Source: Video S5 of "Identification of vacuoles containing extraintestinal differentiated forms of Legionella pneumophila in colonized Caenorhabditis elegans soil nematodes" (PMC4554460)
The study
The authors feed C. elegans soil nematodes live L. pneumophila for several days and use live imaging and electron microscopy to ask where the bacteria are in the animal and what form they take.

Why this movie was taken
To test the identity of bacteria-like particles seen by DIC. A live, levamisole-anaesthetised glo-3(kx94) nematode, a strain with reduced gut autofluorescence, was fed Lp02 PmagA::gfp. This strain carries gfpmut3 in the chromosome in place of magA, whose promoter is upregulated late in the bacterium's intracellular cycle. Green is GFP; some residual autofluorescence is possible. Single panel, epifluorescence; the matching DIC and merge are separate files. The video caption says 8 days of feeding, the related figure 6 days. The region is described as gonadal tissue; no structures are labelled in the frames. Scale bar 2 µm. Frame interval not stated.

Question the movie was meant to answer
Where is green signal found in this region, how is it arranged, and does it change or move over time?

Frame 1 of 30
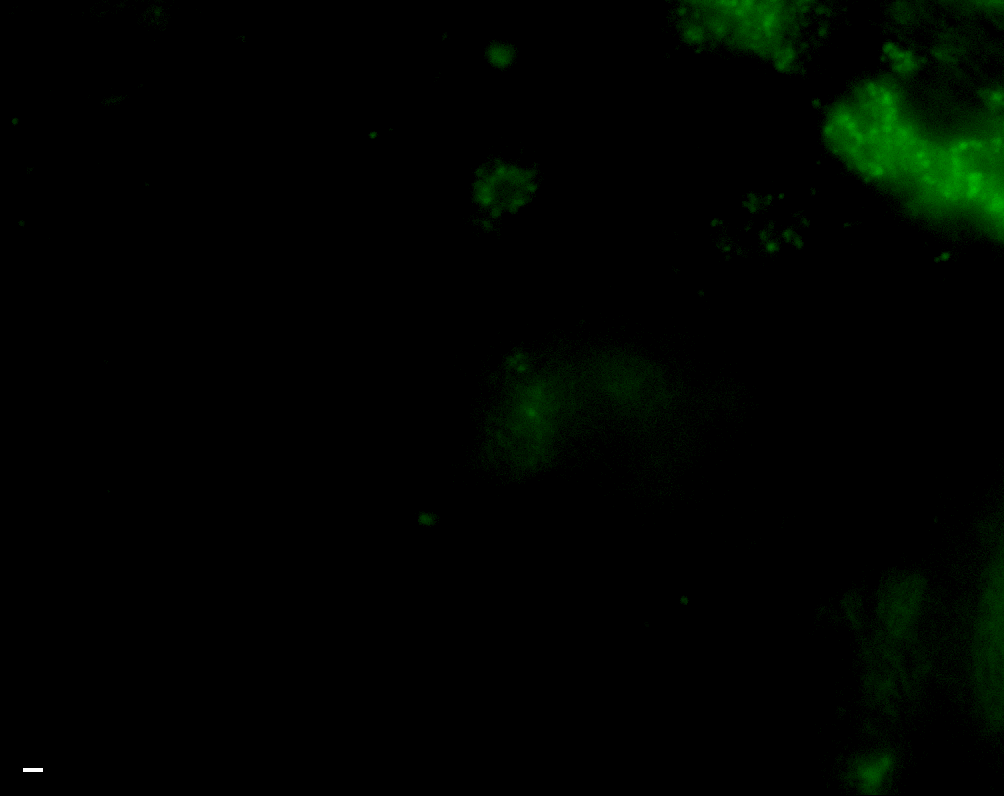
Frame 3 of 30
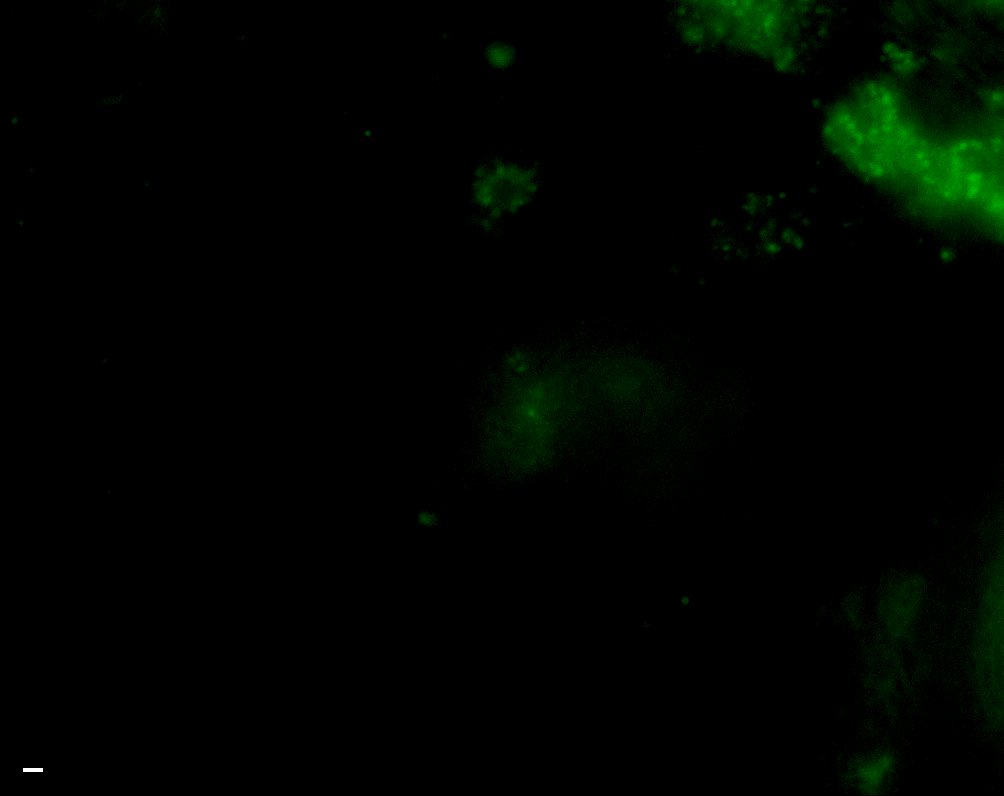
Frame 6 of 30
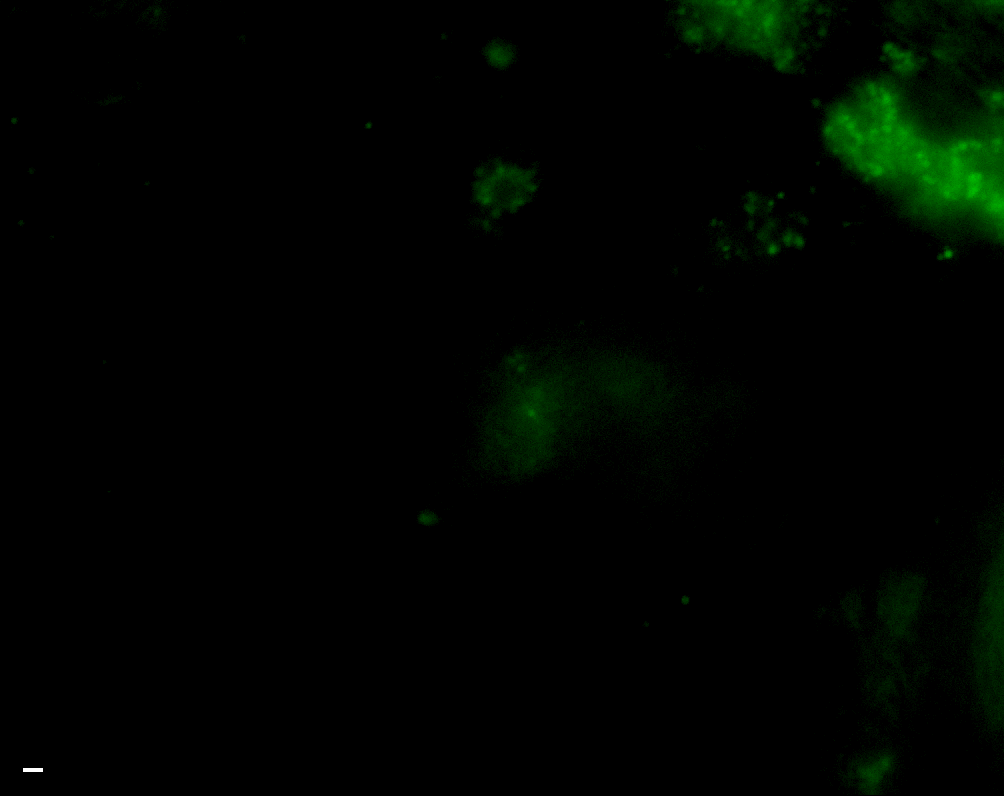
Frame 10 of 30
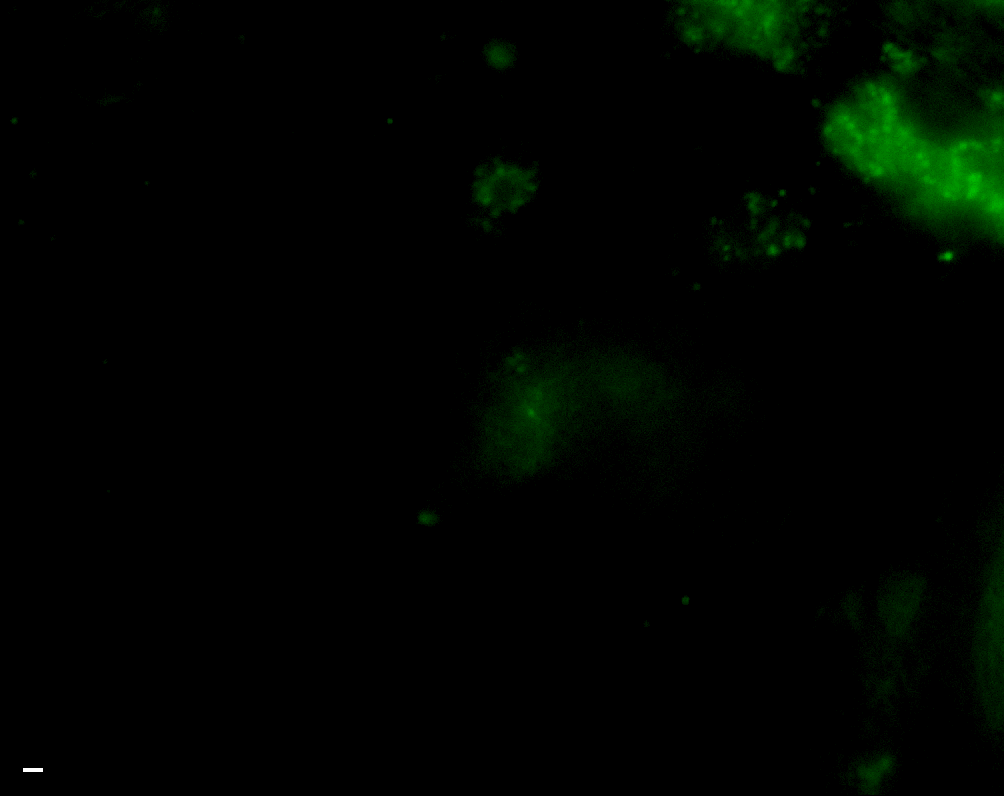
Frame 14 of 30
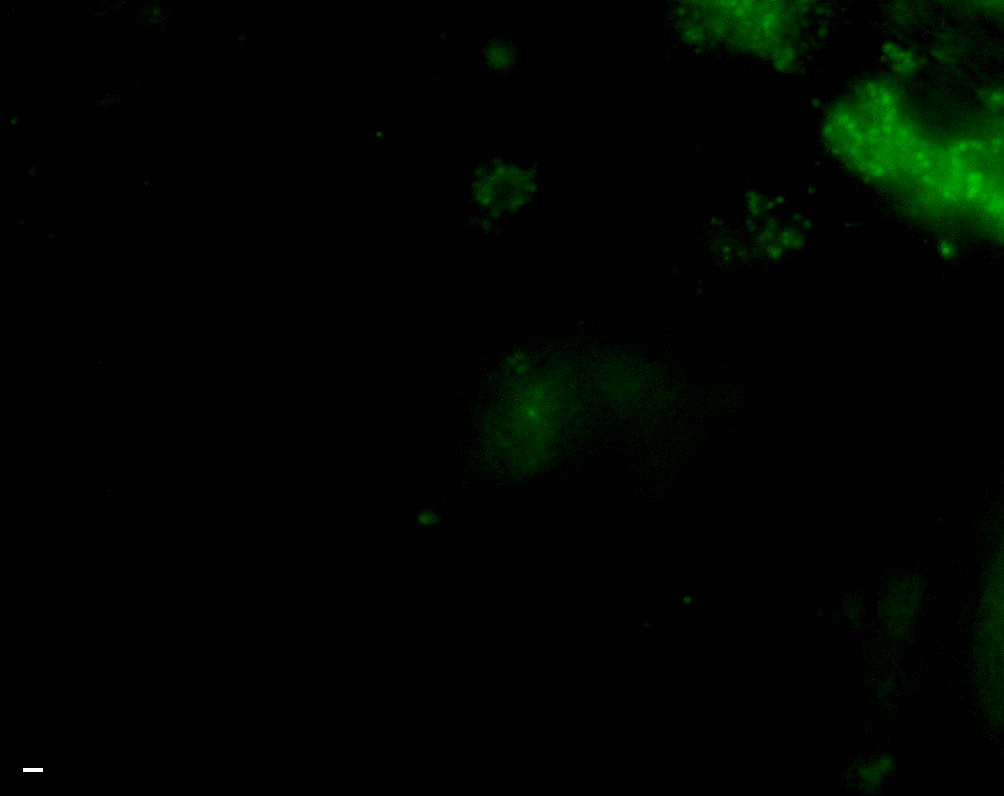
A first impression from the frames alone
Part of the loose cluster changes from separate particles to a hazy, partly hollow arc, while the small particles on the other side stay separate. Seen: in frames 1-3 the band-facing half of the cluster is a set of separate, roughly 1 µm particles. From about frame 11 they broaden and blur together. By frames 21-25 they outline an open ring or arc around a darker centre, and this persists in altered form to frame 30. The small dots on the far side and upper edge stay fairly sharp. The notes record a threefold rise in signal and rearrangement, but not this hollow geometry or the difference between the two halves. Inference: the large bodies may be swelling, docking round a vacuole, or fusing, or a vacuole may be rising into the focal plane with particles on its surface. Refocusing the whole cluster should also have blurred the neighbouring small dots, so a local change is somewhat favoured. The cluster could still be tilted in depth.

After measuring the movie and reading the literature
Green granule cluster blurs; no bubble found
In one infected worm, a loose group of glowing grains brightens, shifts and partly blurs together, but the matching transmitted-light movie shows no bubble at its centre, and what makes it brighten and blur is still untested.

The decisive test, an unclipped z-stack over time, does not exist, and the best substitute went against a depth explanation. What follows rests on one cluster in one movie.

A loose cluster of green grains lies beside a bright granular band. The first reader saw its band-facing half turn into a hazy, partly hollow arc while small grains opposite stayed sharp, and suggested swelling, fusion or docking round a vacuole.

The blurring is there. All three large bodies followed widen and merge from about frame 11. The contrast between halves is weaker than described: two of four small dots stay compact, the other two widen somewhat by one measure but little by another, and haze grows on both sides. Defocus of the whole cluster is still excluded, because the left dot keeps a peak that such blur would have cut from 69 to 44 or less.

The hollow mostly fails. An enclosed dark spot inside the arc appears in two of 15 frames tested, and it is shallower than one display step; the known granule ring elsewhere is found in all 15. At frames 21-25 the centre is an open notch between bodies.

The matching DIC movie shows the green bodies on small granules, not in the smooth vacuoles nearby. A circle test finds three of four visible vacuoles at every time point and the fourth at two of four, but at the arc never exceeds chance. A faint vacuole could escape it. The patch is mobile, at the 93rd percentile of the field. I first took one body's DIC contrast swing as a sign of movement in depth. Across seven bodies contrast and green width are not consistently linked, so I withdraw that.

I favour grains shifting and overlapping while clipped haze rises above the display threshold. Removing 8 grey levels, enough to abolish the band's rise, reduces the cluster's rise from 2.7 to 1.8 fold. The rest is unexplained: the band-facing half still doubles, and DIC sharpness does not change. New material coming into view, or light-induced brightening with leakage, could do this. A 2025 paper describes gut granules that brighten under blue light and spread a cloud, but fast, not in adults, and not in glo-1 worms. Supplementary Figure S2 shows that glo-3 worms keep some green puncta, so whether these grains are bacteria or residual autofluorescence is untested.

The source paper describes partly fluorescent, motile bacteria in vacuoles, not this change. A z-stack and an uninfected glo-3 control would settle it. Interest is low.

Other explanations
1. Light-induced brightening and leakage of autofluorescent granules, like the gut granule green flash: about 25%. FOR: all three parts rise and fall together; a cloud grows round the cores; a diffuse patch and a small dot elsewhere also rise early (slopes 1.2 and 1.23); right half gains light beyond the offset. AGAINST: published flashes last about 2 s per granule, were not seen in adults (0 of 5) and were lost in glo-1; cores here do not clearly dissipate. Untested: frame interval unknown, no uninfected glo-3 time series.
2. Motile GFP bacteria rearranging in a loose group: about 12%. FOR: the paper's general reading; mobile patch. AGAINST: no boundary detected; nearby round vacuoles with moving particles are mostly dark in green. Bacterial identity of the grains is untested.
3. Swelling, fusion, or docking round a vacuole, or a vacuole rising into focus (first reader): about 8%. FOR: two right-hand bodies do merge optically and widen. AGAINST: no edge above chance in DIC, hole in the arc in only 2 of 15 frames, smaller spots are again resolved in frames 28-30. The DIC test could miss a faint vacuole.
4. Whole-field focus change, stage drift or splice: about 5%. AGAINST: compact dots, drift at most 1.4 px, consecutive correlations 0.94-0.98.

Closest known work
PMC12610399 (passages opened) is the nearest: blue light makes C. elegans gut granules brighten, spread a cloud and dim. Same: GFP channel, levamisole, brightening plus surrounding cloud. Differs: larvae rather than adults, about 2 s per granule, lost in glo-1, no infection. Left as new: only a possible slow, synchronous form in one glo-3 worm, untested. PMC4554460 (source, opened): same movie, no mention of this change. Not opened, search abstracts only: PMC3735983 and PMC3720247 (blue granule and death fluorescence), PMC6268011 (GLO-3 with CCZ-1 activates GLO-1), PMC11708769 (adult autofluorescence overlaps GFP). Searches found no paper on this cluster behaviour.

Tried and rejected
Depth movement read from DIC contrast: rejected as evidence, no consistent link in 7 bodies. Whole-cluster defocus. Blur alone: sigma 4 px raises the match of frames 4-6 to 21-24 only from 0.83 to 0.89. Drift and splice. DIC vacuole edge by circle score: none at the arc, with positive controls found in 3 of 4 vacuoles at every time point. Merge as less clipped data: same green values. Gaussian fits of large bodies: unstable after overlap.

